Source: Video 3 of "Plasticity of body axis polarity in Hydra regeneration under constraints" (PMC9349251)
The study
The authors cut tissue rings from two Hydra, fuse them in pairs in different orientations and positions, and film regeneration to test what influences the polarity of the new body axis.

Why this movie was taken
It shows a head-to-foot doublet in the oriented configuration. One ring comes from above and one from below the middle of two separate parents; the head-facing side of one is joined to the foot-facing side of the other, keeping their relative positions along the body. Animals are Hydra vulgaris (AEP) expressing lifeact-GFP in the ectoderm (not among the colours described). Each parent was electroporated with a dye marking its tissue: green, Alexa Fluor 647 10 kD dextran; magenta, Texas Red 3 kD dextran. Which colour is the upper ring is not stated. Rings were held on a wire for 6–8 h, then filmed in agarose wells. In the frames, bright field is left and fluorescence right (the supplement says the reverse). Clock: hours:minutes after excision, 07:15 to 35:15, about 15 min per frame. Scale bar 200 µm.

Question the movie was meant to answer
What body form does this doublet develop, and where do structures appear relative to the two labelled rings?

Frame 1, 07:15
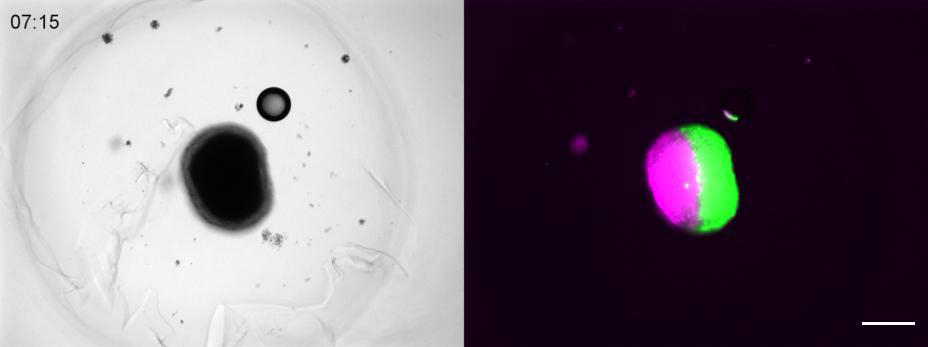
The tissue is a chimera of two *Hydra* body-column rings. Each ring is a tube of two epithelial layers, ectoderm outside and endoderm inside, whose cells carry contractile actin fibres: ectodermal ones run along the body axis, endodermal ones around it. In intact *Hydra*, a head organizer at the mouth end, sustained by Wnt signalling, sets polarity, and column tissue keeps a graded memory of its position. Here both rings point the same way and keep their relative order, so that memory, the actin alignment and the fused wound site should not conflict over direction. The test is whether one normal axis forms, with head and foot at opposite outer ends, or whether the junction also induces structures.

At 07:15 the rings have already joined and their open ends appear sealed, giving a compact, smooth ovoid about 0.4 mm long. A paler outer rim, probably mostly ectoderm, surrounds an opaque interior. Texas Red and Alexa Fluor 647 tissues each hold one half and meet at a sharp border, so the cells have mixed little; bright spots along it could be overlapping tissue or wound debris. The inherited axis should run across this border, yet the ovoid is slightly longer along it, so its shape does not yet show that axis. No tentacles, mouth cone or foot are visible.

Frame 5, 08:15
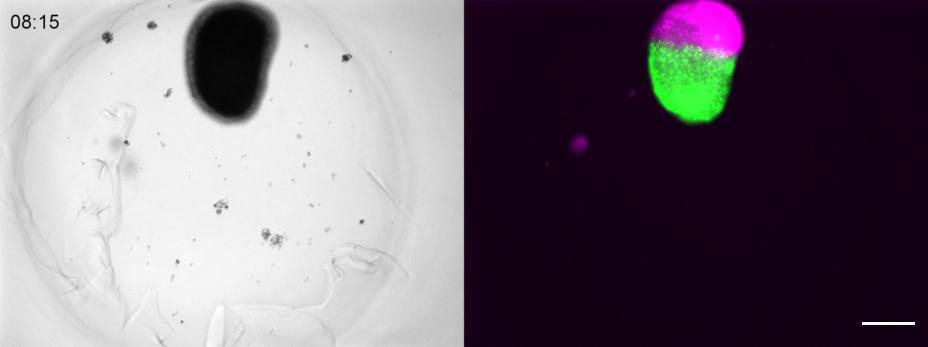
The doublet has deformed from a squat body into one drawn out along the axis both rings should have inherited. Along that axis it measured about 0.35 mm at 07:15 and again at 08:00, was nearly round at 07:45, and reaches nearly 0.5 mm at 08:15, while its width falls from over 0.4 mm to about 0.35 mm. The border is seen close to edge-on before and after, so tumbling through the well explains little of this. Narrowing and lengthening together, with roughly the same estimated volume and within 15 minutes, fits muscle-like shape change and not growth: probably endodermal circular fibres squeeze while ectodermal fibres along the axis relax.

The two tissues still meet at one border, showing that the junction holds as the body deforms. The Alexa Fluor 647 label is speckled beside it, probably because cells there took up dye unevenly or now face the camera, rather than because the rings have mixed. No head or foot structure is visible, so polarity remains unread.

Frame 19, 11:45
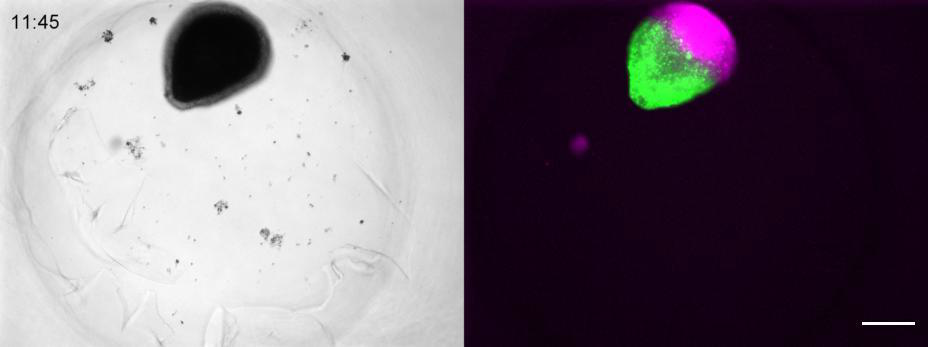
The doublet swells and then suddenly shrinks, as a sealed *Hydra* tissue with a water-filled cavity does. Its wall turns translucent by 10:15, and between 10:30 and 11:00 the body is a teardrop that lengthens from about 0.55 to 0.6 mm without narrowing. It rounds up, still swollen, at 11:15. By 11:30 it is small and opaque again, and it stays so at 11:45. In regenerating *Hydra* spheroids, water drawn in by osmosis inflates the cavity until the tissue ruptures and lets fluid out [PMC8664257], and ruptures tend to open when the fibres contract in an inflated tissue [PMC11925399]. That probably happened here between 11:15 and 11:30, although no hole or jet is seen. Fibre contraction and relaxation, and tumbling, probably add the quicker changes of shape.

The taper always ends in the outer tip of the Alexa Fluor 647 tissue, while the Texas Red end stays broad, and it survives the collapse. The ends therefore seem to differ mechanically: the narrow tip could be an early head or foot region, or simply a tighter wound closure. Shape alone cannot tell these apart, and no tentacles, mouth cone or foot disc are visible. The labelled tissues still occupy opposite domains, so the junction withstands the swelling and collapse without obvious large-scale mixing.

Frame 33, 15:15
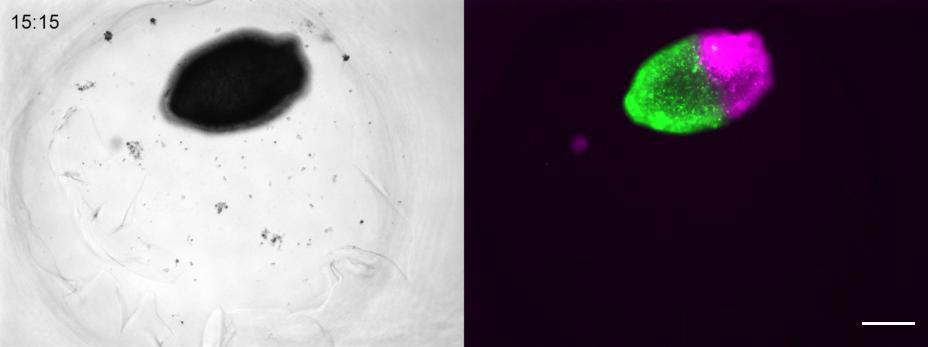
The doublet is settling into a polarised, elongating body along the axis its rings share, while its cavity refills. The outer Alexa Fluor 647 end is the narrow one in every view, even after the body tumbles right round by 12:15, so the taper belongs to the tissue and not to the viewing angle. The body still pulses, shortening slightly by 13:00, but each later extension reaches further: about 0.5 mm at 12:30, 0.6 mm at 14:00 and 0.7 mm at 15:00. It does not thin as it lengthens and gradually lets more light through, so its volume grows by roughly a quarter. Slow osmotic filling after the collapse at 11:30 therefore probably drives part of the lengthening, with the two fibre layers steering it along the axis. Most of the extension is taken up by the Alexa Fluor 647 half, while the Texas Red half stays broad.

Between 15:00 and 15:15 the body contracts into a stout oval without losing volume, and a small bump stands on the shoulder of the blunt Texas Red end. It could be an early head structure or just puckering under contraction; one appearance cannot decide. A head there would make the narrow tip a likely foot. The junction stays sharp and smooth, with no outgrowth.

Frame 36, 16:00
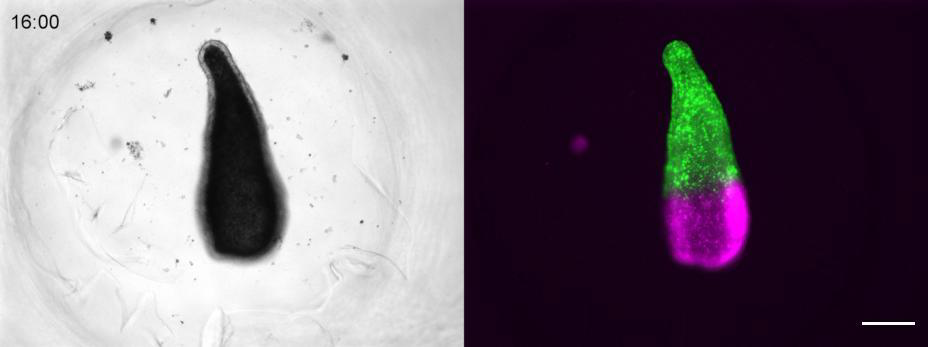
The doublet now contracts and re-extends as one coordinated column, much as a *Hydra* body does. It stretches from about 0.6 mm at 15:15 to nearly 0.9 mm at 15:30, shortens to about 0.6 mm at 15:45, and is long again by 16:00. Repetition of nearly the same shape within 30 minutes points to muscle action rather than growth: probably ectodermal fibres along the axis relax while endodermal circular fibres squeeze the cavity, then the ectodermal fibres shorten it again.

The Alexa Fluor 647 half still lengthens more, to about two-thirds of the body, and its outer part narrows into a stalk with a rounded tip. That resembles a foot and peduncle, but without proof of a basal disc the identity stays a guess. The Texas Red end remains broad and blunt. Its shoulder bump flattens into squared corners as the body extends, so it is not yet evidence of a tentacle or head. The junction stays coherent and without outgrowth.

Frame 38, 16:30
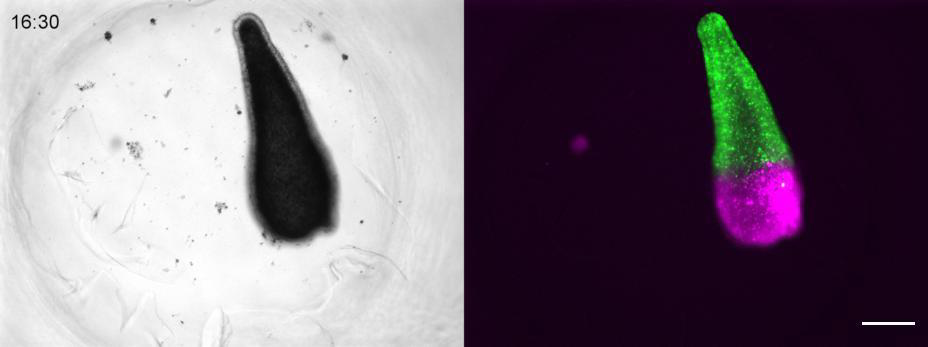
The doublet holds its extended posture instead of pulsing back: it stays near 0.85–0.9 mm from 16:00 to 16:30 while swinging and shifting across the well. The ectodermal fibres along the axis are probably staying relaxed, with tone in the endodermal circular fibres or cavity pressure keeping the column long. The Alexa Fluor 647 half still makes up about two-thirds of it and tapers smoothly to its rounded tip.

At 16:30 a small knob, set off by a notch, stands on the shoulder of the Texas Red end, which was smooth at 16:15. The knob carries Texas Red, so it is doublet tissue and not debris. Because it shows in an extended body, overall contraction alone explains it less well than at 15:15. The brightly labelled flank has turned slightly toward the viewer, so a roll may simply have brought it into profile. An early tentacle bud is possible, but it would be early for *Hydra* head regeneration; a local fold or wound remnant also fits. The junction remains without outgrowth.

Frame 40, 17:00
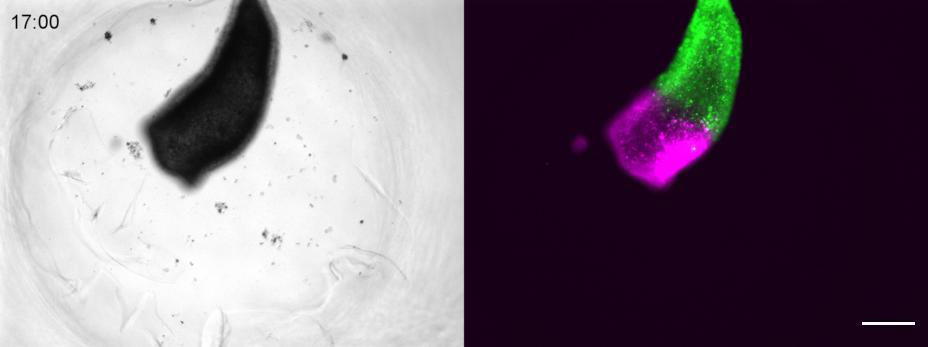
The doublet extends further and bends as a single column: at 16:45 more than 1 mm is in view, the longest so far, with the Alexa Fluor 647 tip already beyond the field. The Alexa Fluor 647 half becomes thin and nearly even in width as it lengthens, which fits endodermal circular fibres squeezing while ectodermal fibres relax. The curve probably reflects uneven ectodermal tone between flanks, or contact with the well wall. By 17:00 this half is thicker, suggesting partial shortening, but total length cannot be read.

The Texas Red end now carries projections in three successive extended views: the 16:30 knob, a small nub at its tip at 16:45, and two corners flanking a low dome at 17:00. One corner lies on the same brightly labelled flank as the knob, so the two may be one structure seen after rolling. This strengthens early tentacle buds around a forming mouth cone over chance puckering, though buds are not yet proven. The junction remains smooth.

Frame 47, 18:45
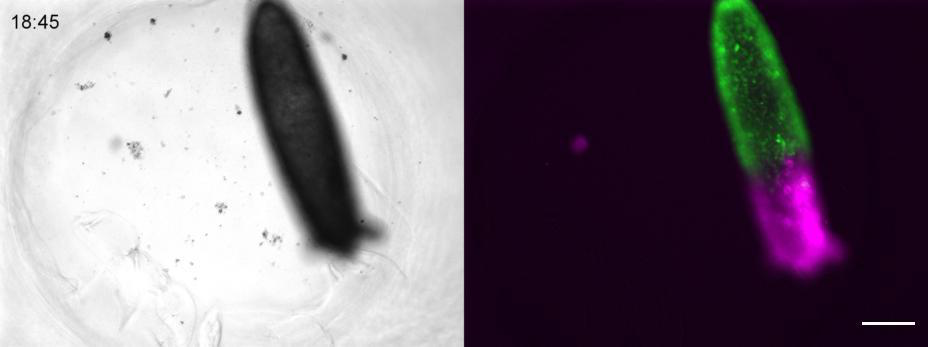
The doublet is building a head at the outer end of its Texas Red tissue. That end shows a small nub at 17:15 and paired rounded bumps by 17:45 and 18:15. At 18:30 short finger-like projections, the clearer about 0.1 mm long, stand on opposite flanks, and one still juts out at 18:45. Because they persist across different views and a fully stretched body, they are very probably tentacles, so the 16:30 caution about early buds was too strong. No mouth is resolved. Since the rings kept their relative order, the Texas Red ring is probably the upper one.

The body stretches to at least 1.2 mm at 18:30, now with the Texas Red half lengthening too, then shortens by 18:45. The narrow Alexa Fluor 647 tip stays near one place while the head end sweeps widely. This fits an attached foot, although lodging against the wall could do the same. The junction remains smooth, consistent with one continuous axis and no extra organizer there.

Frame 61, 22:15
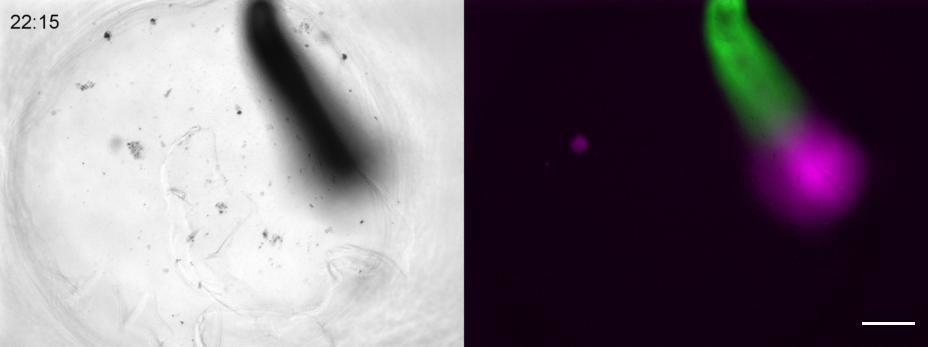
The doublet empties much of its swollen body cavity between 20:00 and 20:15. Up to 19:45 the column had become steadily wider and more translucent. It contracts at 20:00 to under 0.6 mm in view while still translucent. By 20:15 it has re-extended as a slim, opaque column whose estimated volume is about a third smaller, at a similar sharpness of focus. Contraction of ectodermal fibres along the axis probably forced the fluid out, through either a new mouth or a rupture; the opening itself is not seen. In regenerating *Hydra* a stabilised mouth lets accumulated fluid escape earlier [PMC8664257].

The animal also behaves like a polyp anchored by its foot. The narrow Alexa Fluor 647 end stays near the same place while the body contracts at 20:00 and again at 21:15–21:30, and while the head end swings from one side of the well to the other several times up to 22:15. This strengthens the case for a sticky basal disc, although the tip lies at or beyond the field edge and lodging is not excluded.

Tapered projections flank the Texas Red end at 19:30, 20:15 and 20:30. That end then mostly tilts out of focus, but at 22:00 it returns with short projections spreading from it and carrying Texas Red, so the tentacles around a forming head have persisted. The junction shows no outgrowth, though fine detail is often lost.

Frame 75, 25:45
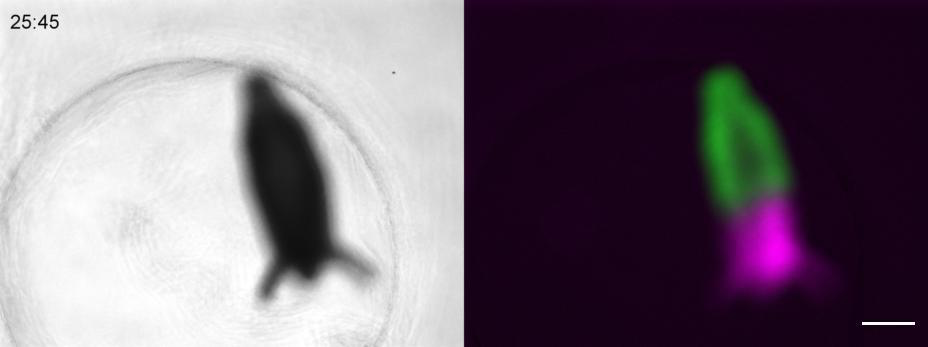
The doublet now has the body plan of a single small polyp, with a head on the Texas Red tissue and an attached end on the Alexa Fluor 647 tissue. At 23:15 three short projections, the longest about 0.1 mm, stand out around the Texas Red end and carry its label, so that ring built them. At 24:15 the middle one is finger-like between two lateral ones, which makes it very probably a third tentacle. By 25:45 the lateral tentacles are slimmer and about 0.15–0.2 mm long, and the middle one looks like a short cone, probably because it points toward or away from the viewer. Longer tentacles could reflect growth or simply relaxation. No hypostome or mouth is resolved.

The Alexa Fluor 647 tip, now fully in view, stays at the same spot on the well wall while the head swings across. It holds even when the body draws into a compact form at 25:00 and looks like a ball at 25:15, either contracted or seen end-on, and then stretches beyond 1.2 mm by 25:30. Adhesion by a basal disc is now more likely than lodging, though the disc cells are not resolved. Between 23:15 and 24:15 the column also becomes slimmer and more opaque at a similar length, so it has probably refilled and released fluid again. The junction still bears no outgrowth, as expected if the inherited polarities agree.

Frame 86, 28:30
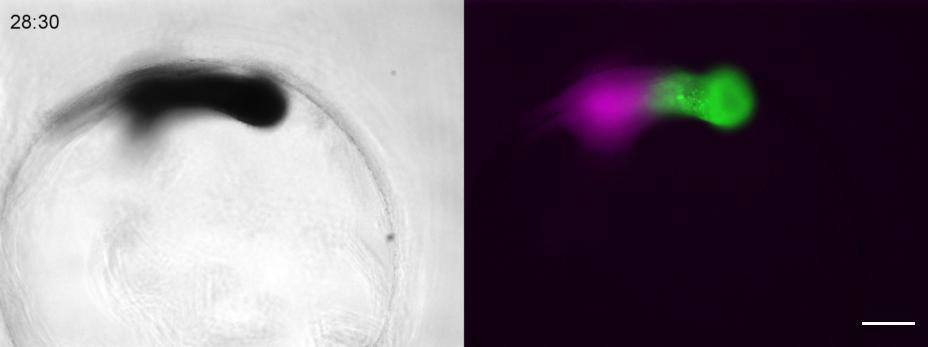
The polyp is lengthening its tentacles while its body contracts, stretches and swings about its attached end. It is compact at 26:15 and 26:45, spans about 1 mm by 27:15, is near 0.8 mm at 27:30, a barrel by 27:45 and a ball, contracted or seen end-on, at 28:15, so these length changes are muscular. The Alexa Fluor 647 tip returns to the same wall site after each swing, further supporting a basal disc.

At 28:00 three Texas Red-labelled tentacles are in focus, the outer two about 0.2 mm long; at 28:30 one appears to reach 0.3 mm, though blurred. The tentacles look shorter and thicker in the contracted barrel at 27:45 than in the extended views before and after it, so posture as well as growth sets their length. Growth probably contributes, as *Hydra* column cells move into tentacles and differentiate. Their speckled label probably reflects uneven dye among recruited cells.

The rounded Alexa Fluor 647 end at 28:30 is probably bent stalk seen partly end-on. The junction remains free of outgrowths, consistent with one shared axis.

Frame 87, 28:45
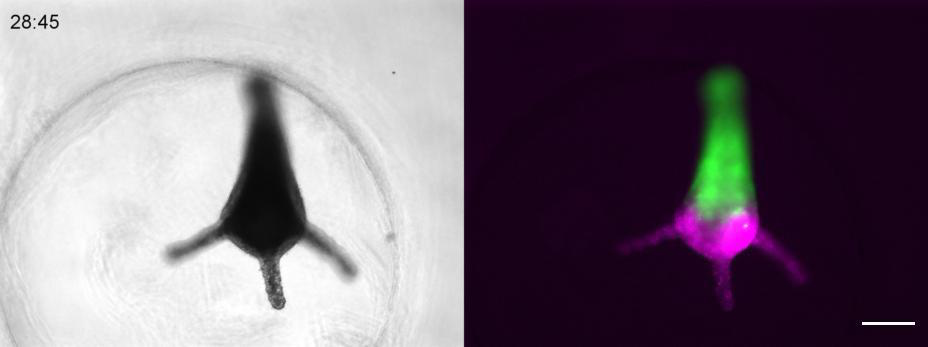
The polyp swings its head about a quarter turn around its attached end and straightens within 15 minutes, giving the clearest view yet of one complete head-to-foot axis. Uneven contraction of ectodermal fibres on opposite flanks probably drives the swing. The Alexa Fluor 647 tissue again narrows to a tip at the well wall, which supports both the foot attachment and the bent-stalk reading of the rounded end at 28:30.

Three Texas Red-labelled tentacles, about 0.2–0.25 mm long, spread from the head. The middle one is in focus and has a knobbly surface, probably from battery cells packed with nematocytes. The 0.3 mm seen at 28:30 was therefore probably stretch or blur. The head slopes toward the middle tentacle's base, so a hypostome may lie behind it; no mouth is visible.

Alexa Fluor 647 tissue spans about 70% of the column, while Texas Red tissue forms a short, broad head and the tentacles. That is only slightly more than the two-thirds it already spanned at 16:30, so tentacle formation has changed the division of the column little. The junction, just below the tentacles, bears no outgrowth.

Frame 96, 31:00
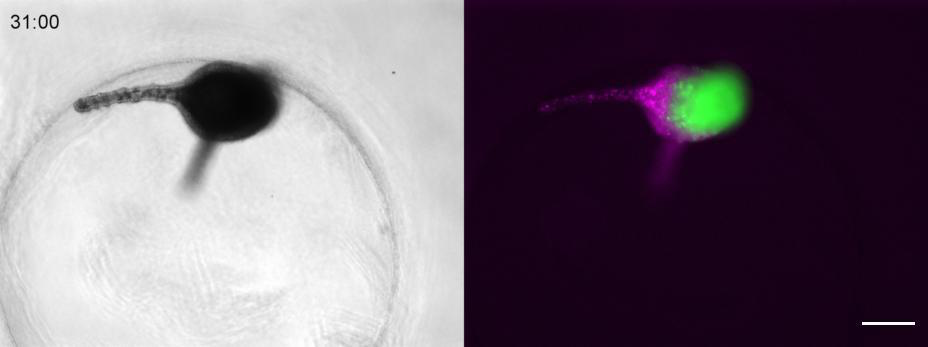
The polyp is lengthening its tentacles while the body keeps swinging, bending and contracting about the attached foot end. In similar extended postures, the two lateral tentacles go from about 0.25 mm at 28:45 to roughly 0.3 mm at 29:45 and 0.4 mm at 30:45. This gradual gain in sharp views suggests growth, with Texas Red-labelled head cells probably moving into the tentacle bases. A gain of more than half in two hours is fast, so relaxation and thinning probably contribute. Tentacle muscle can indeed change length quickly: at 29:00 the lateral tentacles shorten to about 0.15 mm as the column contracts, and they are long again by 29:15. Their increasingly beaded surface fits battery cells and their nematocytes being spread along a slimmer tentacle.

Between 30:45 and 31:00 the column shortens from about 0.75 mm to a ball near 0.4 mm, probably by contraction of the ectodermal fibres, although tilt could exaggerate this. This time one tentacle stays about 0.4 mm long, so tentacles can shorten with the column or stay extended without it. The ball sits against the usual attachment site, again consistent with a basal disc. No second head or foot has appeared at the junction.

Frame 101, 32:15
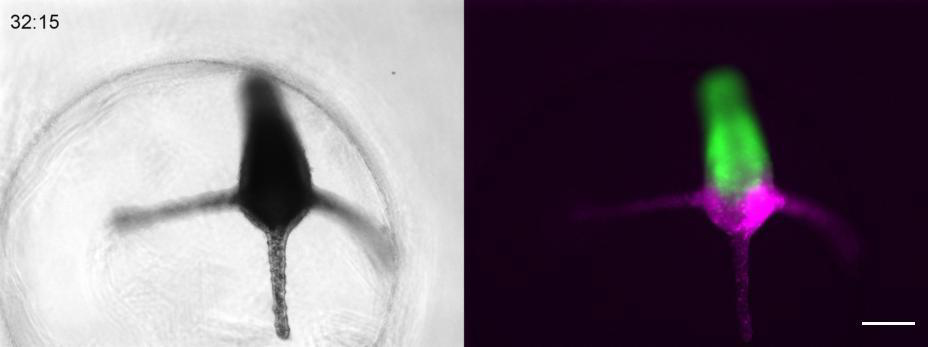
The polyp is cycling through full-body contraction and extension while its foot end stays put. From the ball at 31:00, the column reaches about 0.6 mm at 31:15 and 1 mm at 31:30, folds into a compact bent body at 31:45, then re-extends, and is about 0.65 mm long at 32:15. Each stroke takes 15 minutes or less, so alternating ectodermal and endodermal contraction must drive it; *Hydra* polyps are known to do this spontaneously. The Alexa Fluor 647 tip returns to the same wall site each time, further evidence of basal disc adhesion.

The similar postures at 31:15 and 32:15 allow a fair comparison: the middle tentacle goes from about 0.35 to 0.4 mm, and the clearer of its neighbours from about 0.4 to just under 0.5 mm. Lengthening therefore continues at a rate of some 15–20% in this hour, through growth, relaxation or both. No fourth tentacle or mouth is visible.

Alexa Fluor 647 tissue still forms about 70% of the column, and the junction remains free of outgrowths, so one shared axis persists.

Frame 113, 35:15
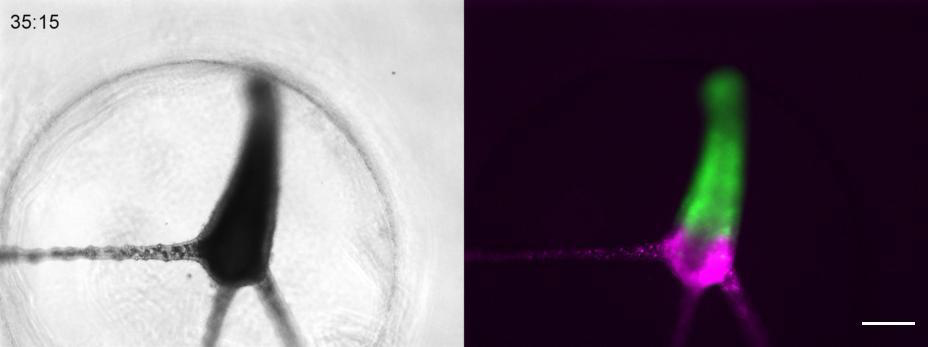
The polyp ends the movie as a single small *Hydra*, still lengthening its tentacles on a finished axis. The sideways tentacle goes from just under 0.5 mm at 32:15 to about 0.6 mm at 33:45 and 0.7 mm at 34:45, and runs past the field at 35:15, over 0.75 mm. It stays long even at 34:45, when the column contracts to about 0.4 mm, so growth now looks more important than at 32:15, although stretch contributes and rolling could swap which tentacle is seen. Texas Red specks thin out along it from a bright base, which fits cells moving in from the head and spreading.

The column re-extends to about 0.8 mm by 35:15. Its Alexa Fluor 647 tip keeps its wall site and swells slightly beyond a narrower stalk, strengthening the basal disc reading.

Three tentacles mark the Texas Red end, the mouth is unresolved, and the junction formed nothing. In this doublet, the inherited polarities thus probably combined into one axis, with head and foot at opposite outer ends.

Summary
Two fused *Hydra* rings, each probably keeping graded positional memory and actin alignment, reorganised into one small polyp. At 07:15 they formed a closed ovoid, half Texas Red and half Alexa Fluor 647, with a sharp border and no visible polarity. The cavity swelled and the wall turned translucent by 10:15–11:15, then the body shrank abruptly by 11:30, probably an osmotic inflation ended by rupture. From about 10:30 the outer Alexa Fluor 647 end tapered, and it stayed the narrow end thereafter. Slow refilling then accompanied elongation, while from 15:15 the tissue also stretched and shortened as one column within minutes at nearly constant volume, too fast for growth. Opposing contraction of ectodermal longitudinal and endodermal circular fibres probably drove these strokes. Shoulder bumps on the Texas Red end (15:15–17:00) were followed by finger-like projections at 18:30, very probably tentacles. Between 20:00 and 20:15 the swollen body lost about a third of its estimated volume, probably by expelling fluid through a new mouth or a rupture. From about 20:00 the body contracted and swung around its Alexa Fluor 647 tip, which suggests adhesion by a basal disc. Three tentacles were visible at 23:15–24:15 and unmistakable by 28:00–28:45. One reached about 0.75 mm or more by 35:15, probably through both growth and stretch. The labelled domains stayed largely separate, consistent with limited tissue mixing.

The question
The doublet develops a single-axis polyp. Its tentacled head forms at the outer end of the Texas Red ring, and its narrow, attached end, probably the foot, forms at the opposite end of the Alexa Fluor 647 ring. No head, foot or other outgrowth appears at the junction.

The movie answers clearly for overall form and tentacle position: 18:30–18:45 show the early projections, 28:45 the whole axis, and 35:15 the final form. It answers only partly for the foot and mouth, since neither basal disc cells nor a mouth opening is resolved. The supplement's legend says the animal kept its original polarity, which makes Texas Red the upper ring; the frames alone do not show this. In the authors' head-to-head doublet of Supplementary Video 1 a bump at the junction is plain by 15:45, so a similar outgrowth should have been seen here. Single examples of each configuration still cannot show what sets polarity.

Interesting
1. The prospective foot end tapered from 10:30, about eight hours before recognisable tentacles, and kept its taper through the collapse at 11:30. Mechanical polarity may precede visible head formation; in regenerating spheroids the foot pole also seems to be specified faster than the mouth organizer [PMC8664257]. Moderately sure of the order; wound closure could also cause the taper. Test: image lifeact-GFP fibres alongside head (Wnt3) and foot markers in many doublets.

2. The Alexa Fluor 647 share of body length rose from about half to two-thirds by 16:00, before any clear tentacle, and only to about 70% by the end. The foot-end ring seems to elongate more, rather than the head-end ring being used up in tentacles. Fairly sure of the timing, less of the cause, because stretch changes length shares. Test: track photoconverted cells, and swap the dyes.

3. The body filled for hours and emptied within 15 minutes at about 11:15–11:30 and 20:00–20:15, the second time just after a contraction and with tentacles present. The later emptying may mark a working mouth. Fairly sure of the volume losses, unsure of the route. Test: fill the cavity with a fluorescent tracer and watch where it leaves.

4. Tentacles shortened with the column at 29:00 but stayed extended while it contracted at 31:00 and 34:45. Tentacles and column may be controlled separately, and tentacles may grow unequally. Fairly sure of the independent posture, unsure of unequal growth because the other tentacles leave the field. Test: calcium imaging in a wider field, and tentacle lengths after muscle relaxation.

